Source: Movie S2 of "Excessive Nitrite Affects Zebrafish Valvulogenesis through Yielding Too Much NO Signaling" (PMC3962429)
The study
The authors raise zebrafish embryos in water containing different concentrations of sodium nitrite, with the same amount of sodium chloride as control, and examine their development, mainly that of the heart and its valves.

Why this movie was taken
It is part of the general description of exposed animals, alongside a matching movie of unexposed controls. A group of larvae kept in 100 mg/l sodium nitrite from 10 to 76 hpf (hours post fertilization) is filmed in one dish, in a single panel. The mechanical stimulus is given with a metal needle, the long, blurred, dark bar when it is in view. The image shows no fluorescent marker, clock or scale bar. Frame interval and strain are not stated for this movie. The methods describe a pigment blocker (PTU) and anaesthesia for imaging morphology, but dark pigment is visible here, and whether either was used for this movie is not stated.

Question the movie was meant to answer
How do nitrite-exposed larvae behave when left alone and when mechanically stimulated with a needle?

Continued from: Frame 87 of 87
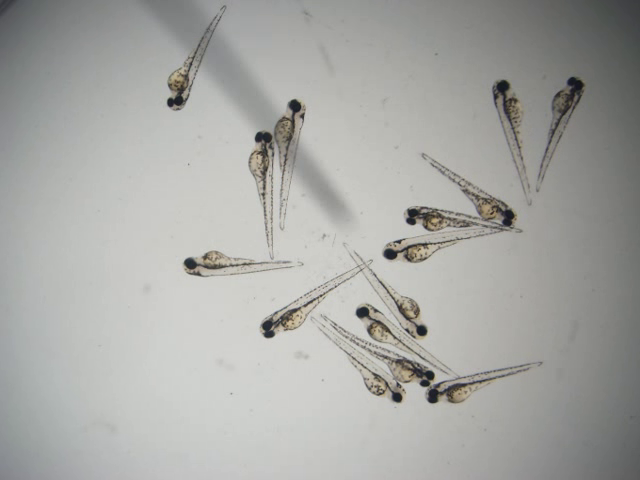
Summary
In normal zebrafish larvae near three days, touch on the head excites trigeminal neurons and touch on the trunk excites Rohon-Beard neurons. These recruit hindbrain and spinal circuits, which drive a fast trunk bend and then swimming. In this movie, the fifteen nitrite-exposed larvae show no recognisable output from that chain. They start no bouts while undisturbed (frames 1 to about 26) and ignore the arriving needle (frames 27-34). The needle then turns three pairs in succession (frames 40-45, 60-62 and 80-82), displacing a neighbour in the last push. Their tails mostly follow the needle while the heads stay close to their starting places, so passive pushing fits best. The exception is the first pair, whose bodies turn about 20° further as the needle lifts (frames 43-45), tails swinging against its movement; release or water flow probably did this, but a brief contraction is not excluded. No bout follows when the needle lifts (frames 47, 64 and 84-87). Apparent bends and smeared eyes beside the shaft (frames 42-43, 59-60, 74 and 79) were probably refraction, because they lay at the ring around the shaft and vanished once it moved away. Pigmented eyes, mostly straight trunks and yolk persist throughout.

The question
Left alone, the exposed larvae lie still. Pushed with a needle, they are carried along and make no recognisable escape. The movie answers the descriptive question fairly clearly but leaves the cause open, so overall the answer is partial. The undisturbed stretch (frames 1-23) shows the lack of spontaneous swimming, and frames 40-47, 60-64 and 80-84 show the failed responses. Only about seven animals were convincingly pushed, the others being untouched or doubtfully touched. Millisecond twitches could fall between frames, and the length of the rest period is unknown. The matching movie of unexposed controls helps: about six of its thirteen larvae bend their tails in the first 13 frames, before the needle arrives, and one curls strongly after a push. It also shows quiet spells and one control carried by the needle without a visible bend, so a single unanswered push is weak evidence; the silence of the whole exposed group is stronger. Attributing it to nitrite still assumes equal handling, frame rate and absence of anaesthetic.

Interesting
1. Locomotion fails although gross form looks largely intact. Nitrite might block function in nerve, muscle or energy supply without disrupting body patterning. I am fairly sure of the mismatch but not of its cause. Checking heartbeat, recording from motor neurons, stimulating muscle directly and moving larvae to clean water would locate the block and test reversibility.

2. One larva of the first pushed pair shows two eyes at frame 47, closer together by frame 79 and nearly one at frame 87, so it rolled slowly and steadily back toward its side without a visible trunk bend. Settling under gravity, without postural control, is my preferred guess; weak fin movement is possible. Close-up high-speed filming and comparison with anaesthetised controls would test this.

3. Pushed trunks stay nearly straight as they pivot. Notochord stiffness probably explains this, but sustained contraction or rigor is conceivable; my confidence is low. Measuring bending stiffness and muscle calcium, before and after a muscle relaxant, could separate these.

